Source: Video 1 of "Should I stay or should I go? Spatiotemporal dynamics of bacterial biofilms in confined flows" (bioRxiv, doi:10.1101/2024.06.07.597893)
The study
The authors let Pseudomonas aeruginosa colonise square microchannels (100 µm × 100 µm, PDMS on glass), push culture medium through at a constant flow rate, and follow biofilm development by microscopy and pressure measurements at several flow rates.

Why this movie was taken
It is one of three matching movies of the initial phase, at 0.2, 2 and 20 µL/min; this one is 0.2 µL/min (printed in the frames). Cells, apparently the wild-type PAO1 GFP strain, were inoculated and left 3 h without flow, then received 1× brain heart infusion medium with ampicillin at 26 °C. Single panel, differential interference contrast (DIC), 40× objective, viewing bacteria on the glass surface; no fluorescence is shown, so grey levels are optical relief, not a marker. One frame every 2 min; the printed clock runs from 00:00 to 03:32 hours. Scale bar 10 µm. The flow direction is not marked.

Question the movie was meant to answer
What do the bacteria on the surface do during the first hours of flow at this rate, and how does their number change with time, if at all?

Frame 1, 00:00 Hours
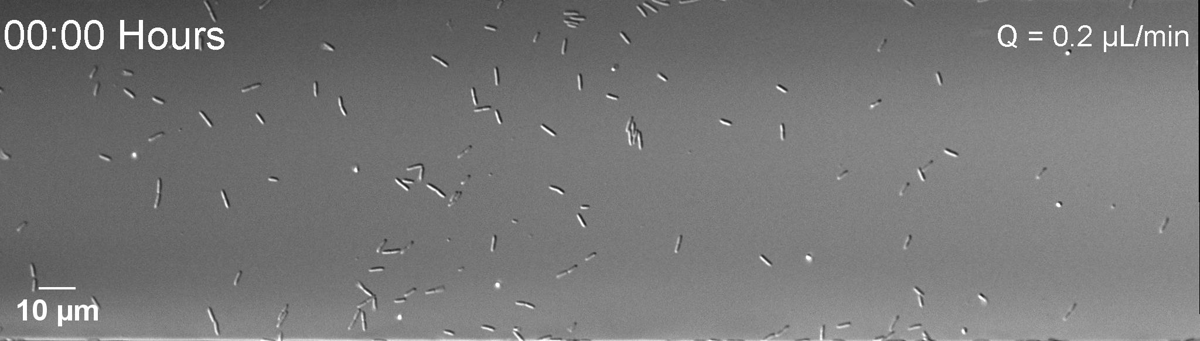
Pseudomonas aeruginosa cells have settled on the glass as a sparse founding population, mostly one layer of separate rods, before any biofilm is visible. In other work, these cells arrive by swimming with a single polar flagellum, attach first reversibly by a pole and then along their length, and use retractile type IV pili to crawl. Surface contact raises second messengers such as cAMP and c-di-GMP, which favour pili, adhesins and matrix production. DIC shows none of these parts, only cell bodies.

The number of cells on the surface will depend on division and arrival set against detachment. Flow brings nutrients and carries away released cells; in this channel 0.2 µL/min means roughly 0.3 mm/s on average and a weak wall shear, about 0.02 Pa. The movie tests which side of that balance wins.

After 3 h without flow, roughly 125 rods lie in varied directions, with no clear alignment to one axis, and one end of the view is much the sparsest. Most lie flat; rods along one diagonal look faint because of the DIC shear direction, not because they are lifted. About a dozen bright round spots are probably cells standing on a pole. A long rod with a mid-cell constriction looks close to division, and two side-by-side groups may be recent siblings, though chance settling could also produce them. One frame cannot show movement or growth.

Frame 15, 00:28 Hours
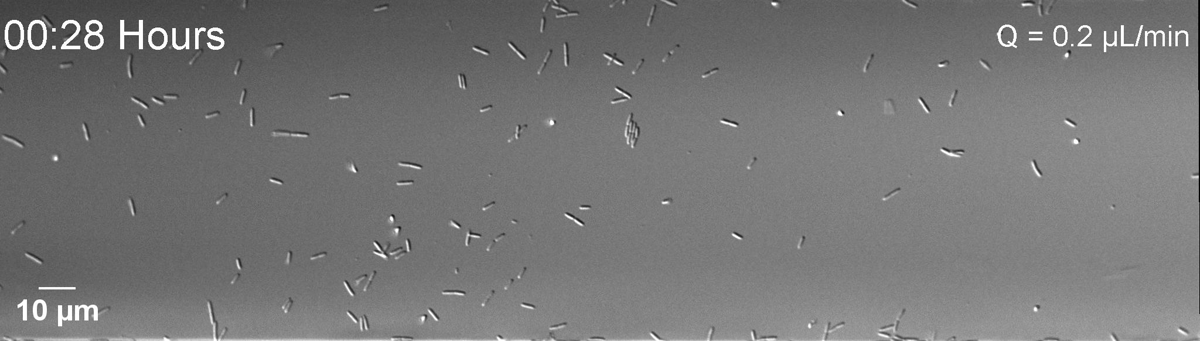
The surface population is turning over quickly rather than simply filling in: cells divide, shift and exchange, so at 28 min there are only slightly more rods, by roughly a tenth. Few occupy their original positions, and unoriented displacements of a few micrometres suggest twitching by type IV pili or brief release and reattachment more than steady drift with flow. At 2 min sampling, a cell that left and one that crawled away can be hard to tell apart.

Growth is active. One tracked rod constricted in the middle by 00:14, and by 00:18 only a short rod lay there, consistent with division and the departure of one sister. In other work on PAO1, a division often leaves one daughter attached while the other detaches, though many divisions keep both (PMC7042694). Such losses would hold numbers down.

Side-by-side groups have different fates. A stack of about five rods near one side wall had spread apart by 00:12. The other group stayed put and became a compact, lens-shaped raft, supporting the sibling reading there. Its cells probably grow in place, held by adhesins and perhaps early matrix.

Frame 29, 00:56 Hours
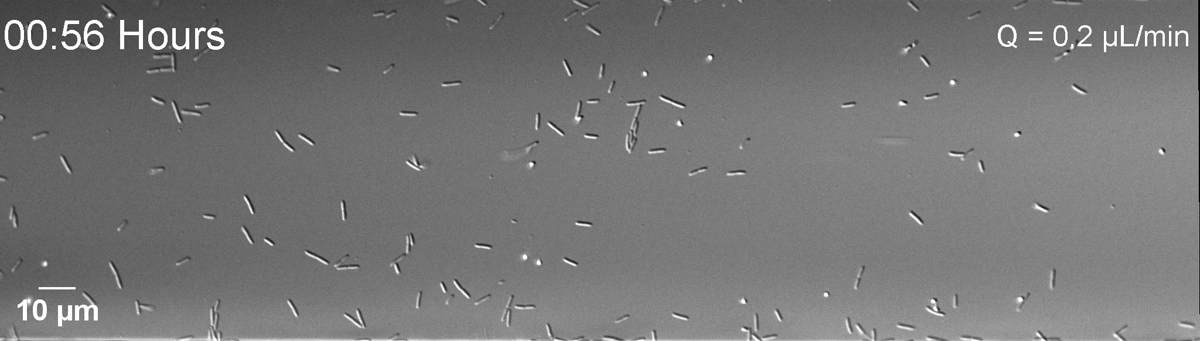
Division and arrivals supply cells while the surface keeps losing them, so the population has grown only slightly, to roughly 150 rods. One constricted rod stayed in place, separated into two end-to-end sisters by 00:42, and had only one left at that spot by 00:46. This strengthens the division-and-departure reading, although the missing sister could have crawled away.

Attachment looks partial for some cells. A few hold one pole sharp on the glass while the other end smears into a fan, as if the free end is swinging within the exposure. Bright round spots are probably rods standing on a pole. Flow or a working flagellum could move the free end. In other work, such polar attachment is the reversible stage, from which cells readily leave.

The raft now corrects my earlier emphasis on staying: its compact stack has thinned to fewer rods, with longer rods strung end to end from it, so even clustered siblings are not firmly held. Any early matrix is evidently too weak to retain them all.

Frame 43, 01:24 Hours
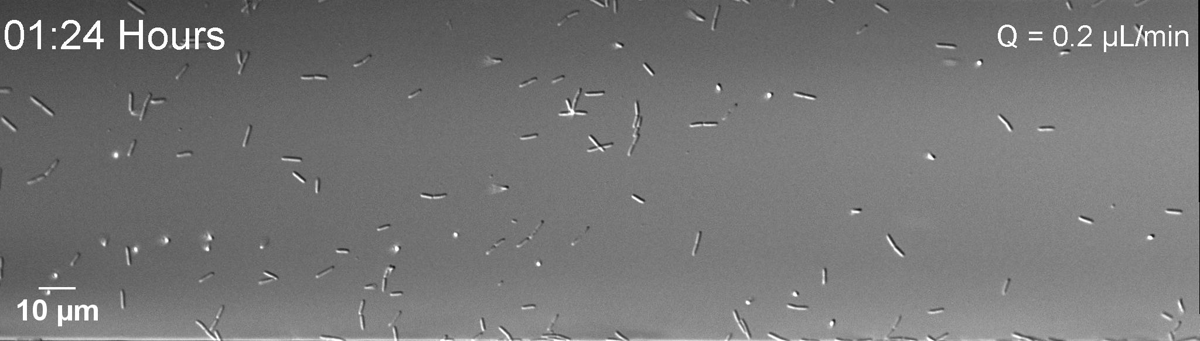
The surface population is still exchanging cells without filling in further, holding at roughly 145 rods, and crawling now looks like a real part of that exchange. Near one end of the view along the channel (flow direction is unmarked), one long rod can probably be followed from 01:10 to 01:24. It advances in steps of a few micrometres, slightly over 1 µm/min, and ends long, so growth apparently continues while it moves. A nearby end-to-end pair bends sharply at its junction by 01:14, then probably shifts as a linked unit in a different direction. Diverging paths argue against passive drift and fit type IV pili pulling, although pili are invisible here.

The raft keeps loosening: its side-by-side rods now form a narrow, partly end-to-end file, while a star-like cluster of crossed rods stands beside it. Some raft cells may have crawled there, or newcomers may have landed.

Fanned and upright cells persist, and at 01:24 most fans trail their free pole toward the same end of the view. That is a first hint of which way the flow runs and that it pushes on weakly held cells, so polar attachment probably still feeds the losses that offset division.

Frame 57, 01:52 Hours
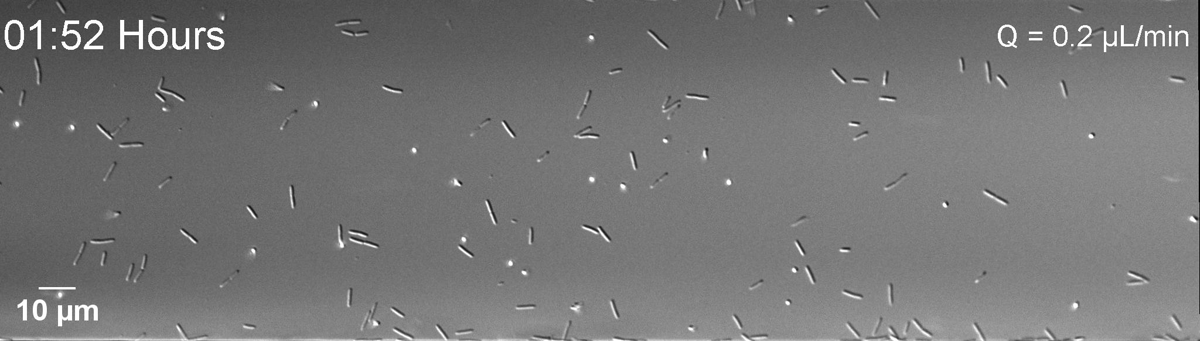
The surface cells keep meeting, pivoting around one another and separating, so clusters come and go while the population still stands at about 140 rods. In one small group away from the raft, several rods had crossed near a common point by 01:34 and drew into a tight fan by 01:42. By 01:48 the likely members lay a few micrometres apart in differing directions, near the 1 µm/min crawl seen earlier, which suggests type IV pili rather than flow pulled them apart. A neighbouring trio kept rearranging but stayed together, perhaps through sticky poles or lingering sister contacts.

The raft has now largely dispersed, so neither kinship nor any early matrix is holding it together. Growth continues, as end-to-end linked cells show. One long pair, absent from its spot at 01:42, lay there at 01:48 and was gone by 01:52, with no convincing match a crawl away. It probably detached, showing that even a cell pair lying flat is not firmly committed.

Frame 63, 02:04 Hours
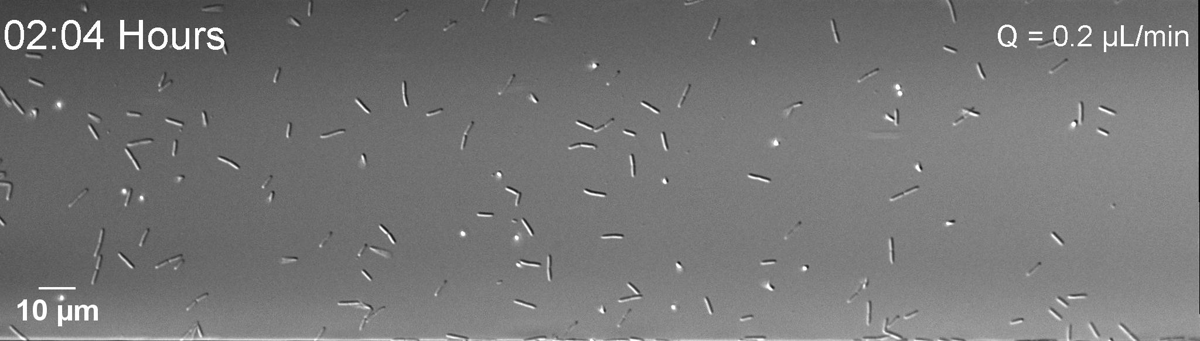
Division is feeding the surface population quickly here, and sisters part almost as soon as they form, yet the count has begun to edge up, to about 150 rods. Within one patch about 50 µm wide, three rods appear to complete division in 10 min. One long rod pivoted and shifted while constricting, became a bent pair by 01:58, and split by 02:02. By 02:04 only one rod lay close to that spot. The other sister may have left, or be the rod lying about 7 µm away. The other two pairs separated but kept likely members nearby, so division does not always mean immediate loss.

Crawling helps disperse them: one rod advanced along its own long axis at roughly 1 µm/min throughout, as pili pulling would produce. Arrivals are equally brief. One cell fanned from a pole at 02:00, lay flat by 02:02 and was gone by 02:04, so even flat attachment can be reversible.

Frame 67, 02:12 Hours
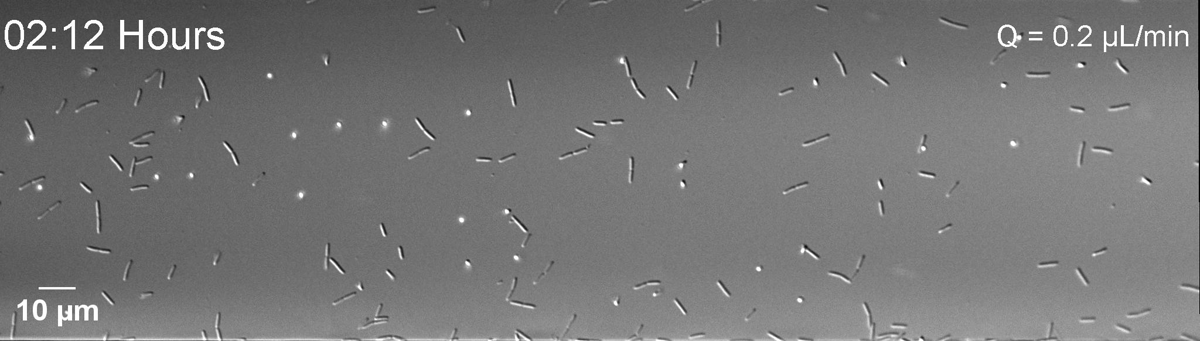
The surface cells are crawling and also loosening their hold, so turnover continues while the population creeps up to roughly 160 rods. In the patch about 50 µm wide near one end of the view, three rods can probably be followed for the full 8 min. Each moves 8 to 10 µm, roughly along its own long axis, but two head toward opposite sides of the channel and the third goes mostly along it. Flow would push them all the same way, so this strengthens the case for type IV pili pulling each cell from a pole.

Just beyond this patch, two neighbouring flat rods were replaced between 02:10 and 02:12 by bright round spots within a cell length of where they lay. They probably tipped up onto a pole, though departure and new arrivals could look the same at this sampling. In other work, cells crawling on one pole readily switch to upright walking, a pili-driven posture also linked to detachment (PMC5515259). Long, constricted rods show that growth continues, though little of it accumulates as cover.

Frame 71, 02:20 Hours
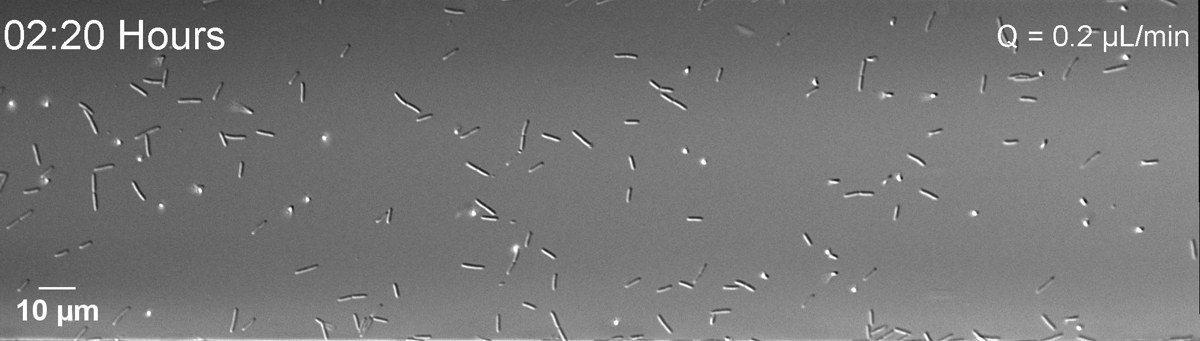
The surface cells are crawling through one another's paths without settling into clusters, and the population keeps edging up, to about 165 to 170 rods. In the roughly 50 µm wide patch near one end of the view, two rods lie tip to tip at 02:16, then continue in opposite directions along the channel. One travels about 11 µm in 8 min, mostly along its own axis. A third rod crosses their path and moves about 5 µm sideways, ending against a long, constricted cell that barely shifts. Flow cannot explain such opposed paths, whereas type IV pili pulling each cell independently can. Touching evidently need not make cells stick.

Division remains coupled to dispersal. One linked pair parts by 02:16, and by 02:18 the sisters are hard to match, leaving crawling or release possible. Another constricted pair, still joined, moves about 7 µm lengthwise, so cells probably keep crawling through late division. Fanned and upright cells persist, keeping weak polar attachment a likely route for loss.

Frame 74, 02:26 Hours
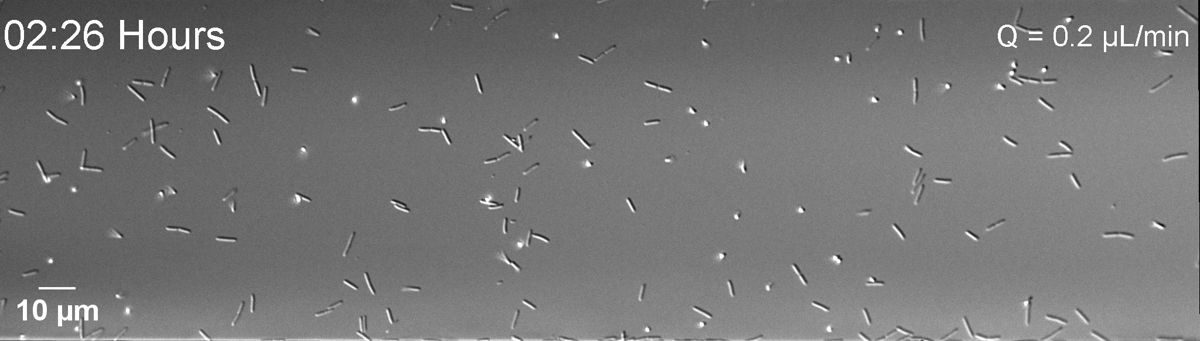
Flow probably helps pull on weak attachments: in the 50 µm patch near one end of the view, most fans at 02:24 and 02:26 spread their free ends toward that end, the same direction as at 01:24, so that end is probably downstream. I left flow and flagellum as equal options at first; a direction kept for an hour favours flow pushing the free pole while its motion blurs it.

Partial attachment can also strengthen: a probable upright cell becomes a fan by 02:24 and a flat rod by 02:26, so standing up need not lead to release.

Division still feeds turnover. A linked pair splits between 02:22 and 02:24, leaving sisters about 4 µm apart; by 02:26 one remains beside a neighbour, while the other has crawled away or detached. A flat rod advances about 4 µm along its axis, mostly in the last 2 min, crossing another rod, as pili pulling would allow. The population stands near 175 rods.

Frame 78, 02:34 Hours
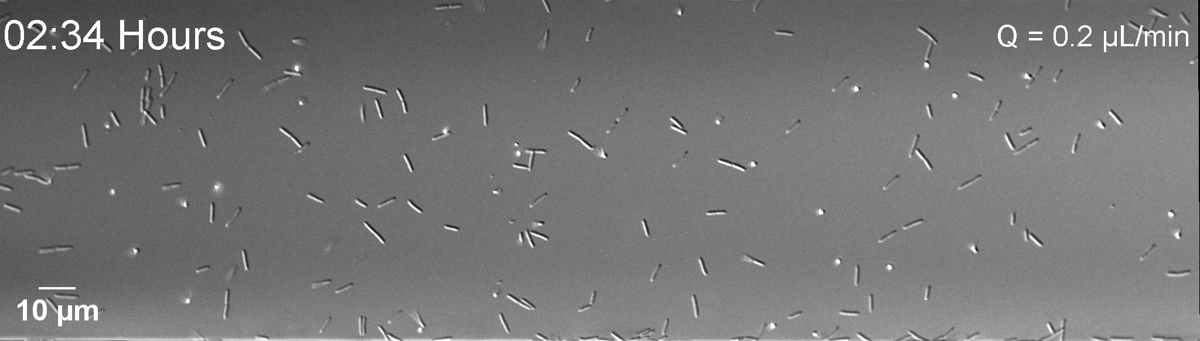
The surface cells are growing and crawling at once, and linked pairs hold too briefly to build cover, while numbers creep up to about 180 rods. In the 50 µm patch, one long flat rod can probably be followed throughout: it travels about 7 µm across the channel, nearly along its own axis. Flow would push it along the channel, so type IV pili probably pull it. A constricted pair just beside it slides about 6 µm lengthwise toward the probable downstream end without separating, so motion again continues while division is incomplete; flow could assist that one.

Grip can fail in just part of a pair. Another linked pair is held by one half at 02:32 and 02:34, while the other half blurs toward the probable downstream end. Two neighbouring cells at 02:28 fan the same way, supporting flow as the force on free ends. At almost the same spot, a smeared rod at 02:32 gives way to a flatter one by 02:34, probably the same cell tightening its hold.

Near the patch's edge, several rods gather into a loose side-by-side file by 02:32, by crawling or recent division; earlier groups suggest it may not last.

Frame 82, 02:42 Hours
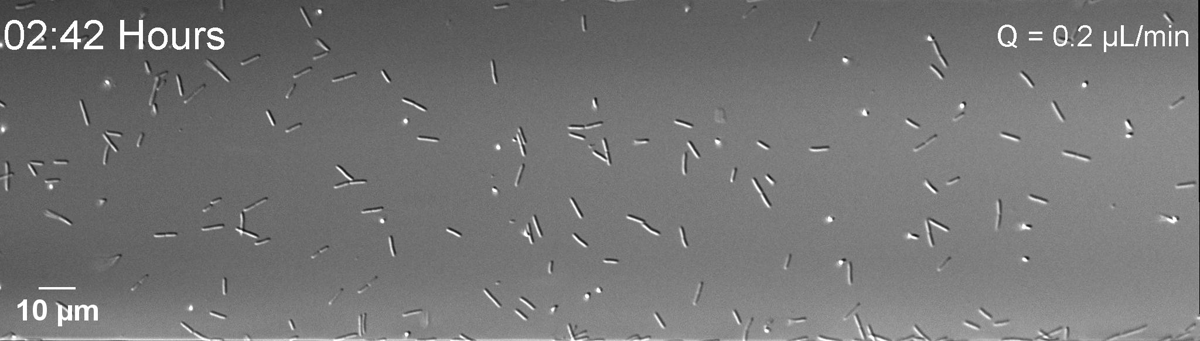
The file of side-by-side rods loosens within minutes, so crowding still does not trap cells. It drops from about eight rods at 02:34 to about five by 02:38, and these keep pivoting against one another through 02:42, perhaps held by brief pole contacts.

Crawling is faster than my earlier 1 µm/min. One flat rod travels about 14 µm in 8 min across the channel, nearly along its own axis, slowing somewhat as it goes. A neighbouring rod moves about 8 µm along the channel, at an angle to its axis. The first path points again to type IV pili, since flow cannot drive it; flow may assist the second, because most fans here still trail the same way.

Arrivals also feed the population: three crossed rods occupy a nearly empty spot between 02:40 and 02:42. Few neighbours were within crawling reach, so most probably landed there, from upstream or after a brief release. The whole view now holds about 190 rods, half as many again as at the start.

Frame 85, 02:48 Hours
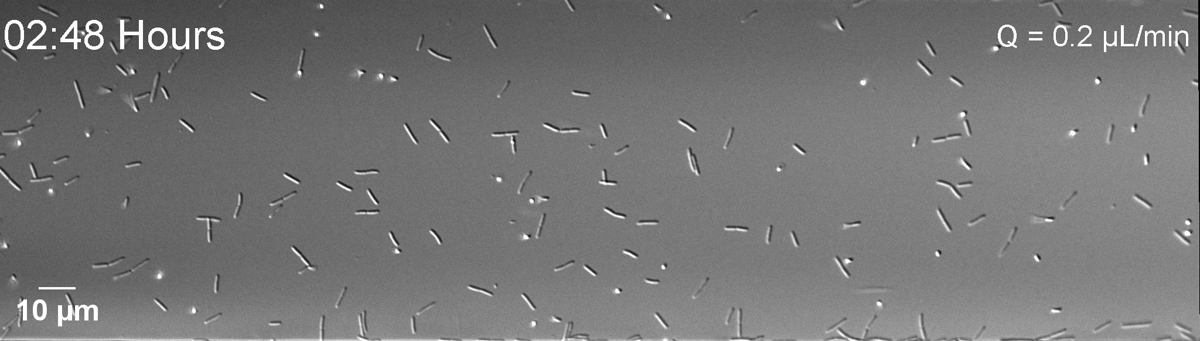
The surface cells are crawling steadily, while many newcomers leave soon after they come, so the population holds near 190 rods over these minutes. In the 50 µm patch near one end of the view, the three crossed rods that probably landed by 02:42 had broken up by 02:44, leaving at most one short rod nearby. They crawled off or detached, so arriving together did not anchor them.

One long flat rod moves about 5 µm across the channel in 6 min, nearly along its own axis. Two others slide 4 to 5 µm away from that end, one past a rod touching it, while fanned cells still trail their free poles toward the end. If that is downstream, both move against the flow, as pili anchored ahead would allow. In other work, flow swings a pole-anchored rod into line so that it twitches upstream, a bias modelled as strongest near 0.1 Pa, above the shear here (PMC6787227); two cells cannot establish a bias in this channel.

A probable upright cell holds its place throughout, so this posture can persist for minutes without release.

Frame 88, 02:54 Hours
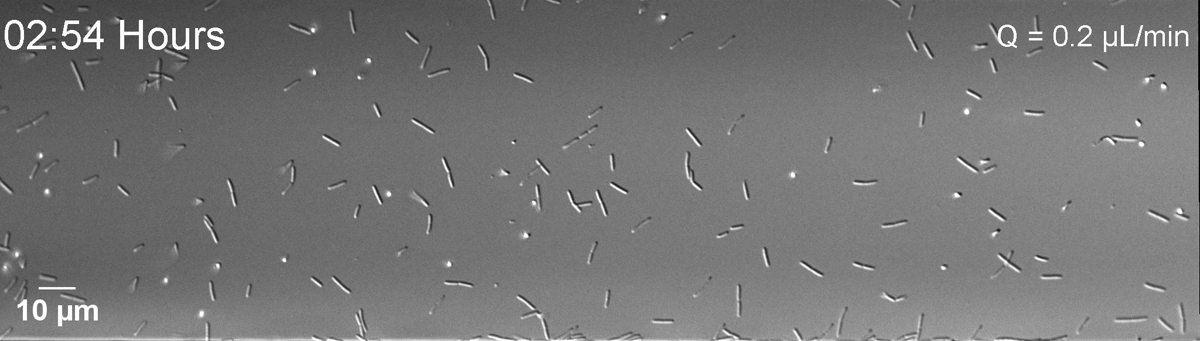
The surface cells again pair persistent crawling with abrupt loss, in a population of about 195 rods that is now rising only slowly. In the 50 µm patch near one end of the view, one rod slides about 5 µm away from that end, close to its own long axis, at nearly 1 µm/min. A linked pair probably does the same while still joined. Fanned poles still trail toward that end, so both probably travel upstream, as type IV pili anchored ahead would allow. A neighbouring rod creeps the other way, so any upstream bias remains unproven.

Loss is faster. A long constricted pair appears by 02:50, probably landing there, and by 02:52 it and another linked pair have left with no convincing match nearby. Meanwhile, the upright cell still holds its spot, now for about 12 minutes, so posture alone does not predict release.

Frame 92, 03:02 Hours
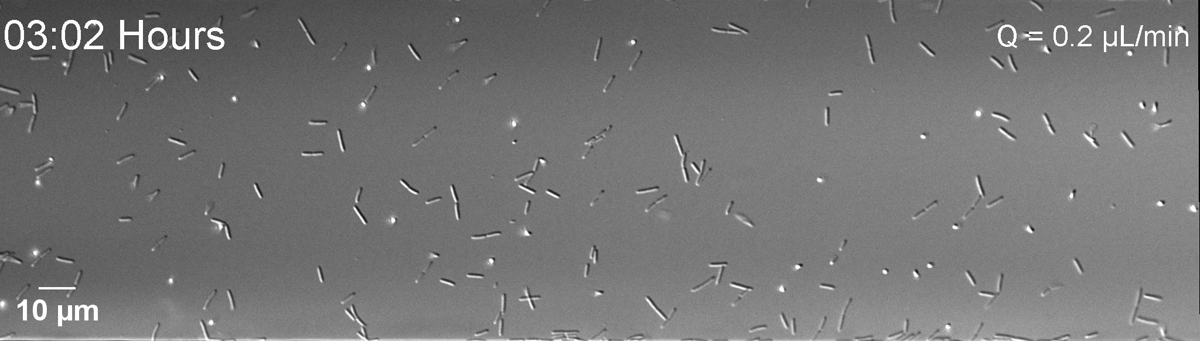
Flow and pili still pull the surface cells in opposite directions here, and the population stands near 200 rods. In the 50 µm patch near one end of the view, fanned cells mostly keep trailing their free poles toward that end. One flat rod meanwhile slides about 11 µm away from it in 8 min, nearly along its own axis. This is the longest probable upstream run so far, and type IV pili anchored ahead would explain it. A general bias is still unproven.

Upright cells can recover. Three bright round spots appear at 02:58 amid shifting rods, and by 03:00 two flat rods and a fan lie within about 4 µm, probably the same cells tipping down, though exchange is possible. Another upright cell holds its place throughout, and a group of two rods and two upright cells stays together, pivoting closer.

Division still leads to dispersal: an end-to-end pair probably folds at its junction by 02:58, and its sisters lie about 4 µm apart by 03:00.

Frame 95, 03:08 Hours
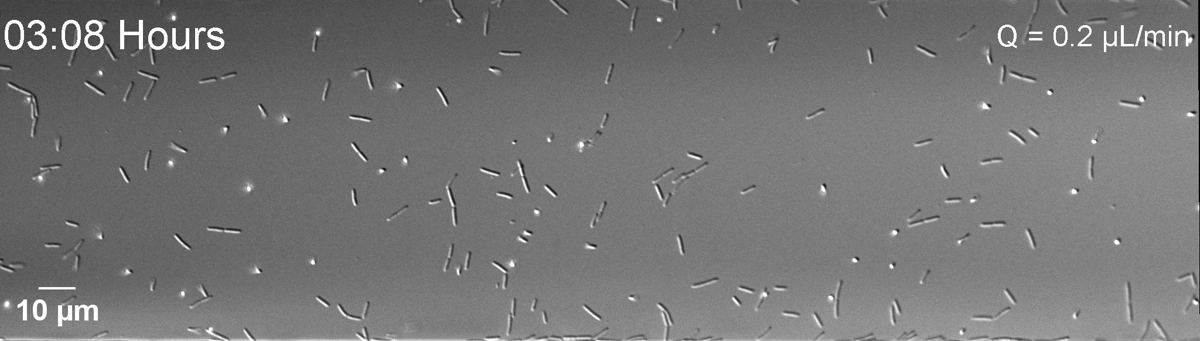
The surface cells can keep moving even when barely attached, and about 200 rods are present. In the 50 µm patch near one end of the view, a fanned cell, probably the same one throughout, shifts about 8 µm in 6 min, mostly across the channel, and finishes upright. Flow cannot explain that direction; repeated pili pulling or brief release and reattachment could. A neighbouring fan probably becomes a flat rod by 03:04 and holds its area, while another rod travels about 6 µm away from that end, probably upstream, at 1 µm/min.

One linked pair stays joined. Its outer pole barely moves as the far sister swings the bent pair straight, toward the probable upstream side, so pili probably pull it. Another pair appears by 03:04 and is gone by 03:06, with no convincing match.

A lone short rod at 03:06 has a comparable tip-to-tip neighbour by 03:08, too soon for growth and division, so end-to-end contact alone does not show siblings.

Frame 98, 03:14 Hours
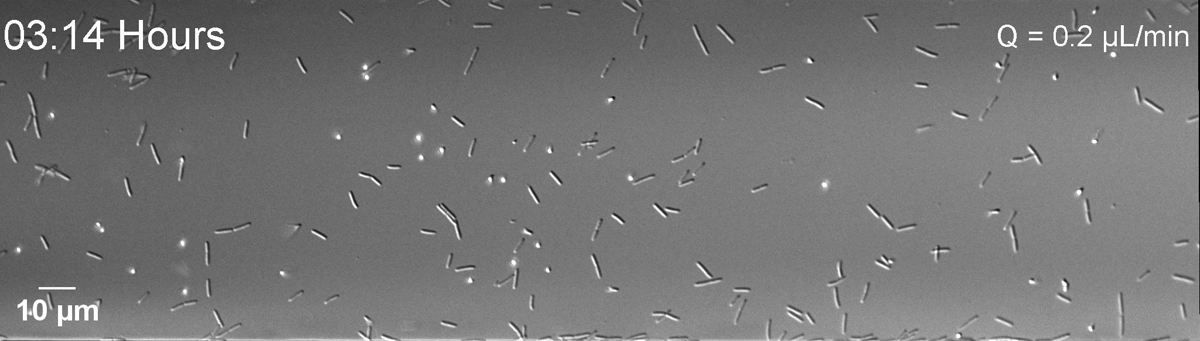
The surface cells are drawing together by crawling while some linked cells hold on, among roughly 205 rods. In the 50 µm patch near one end of the view, one flat rod slides about 7 µm away from that end by 03:12, probably upstream, until it touches another rod. By 03:14 about four rods cross there, most likely pulled in by type IV pili, though arrivals could contribute. Another rod travels about 12 µm across the channel in 6 min, nearly along its own axis, a path flow cannot explain.

Linked cells have different fates. The bent pair nearest the end is still joined at 03:10, parts into rods with a gap of about 3 µm by 03:12, and has vacated both spots by 03:14, by crawling or release. Just beside it, an end-to-end file persists and pivots, with a side rod swinging from it. Contact can therefore outlast neighbouring divisions, but 6 min is too brief to show firm commitment. A second cluster also keeps its place while its upright cell probably tips into a fan.

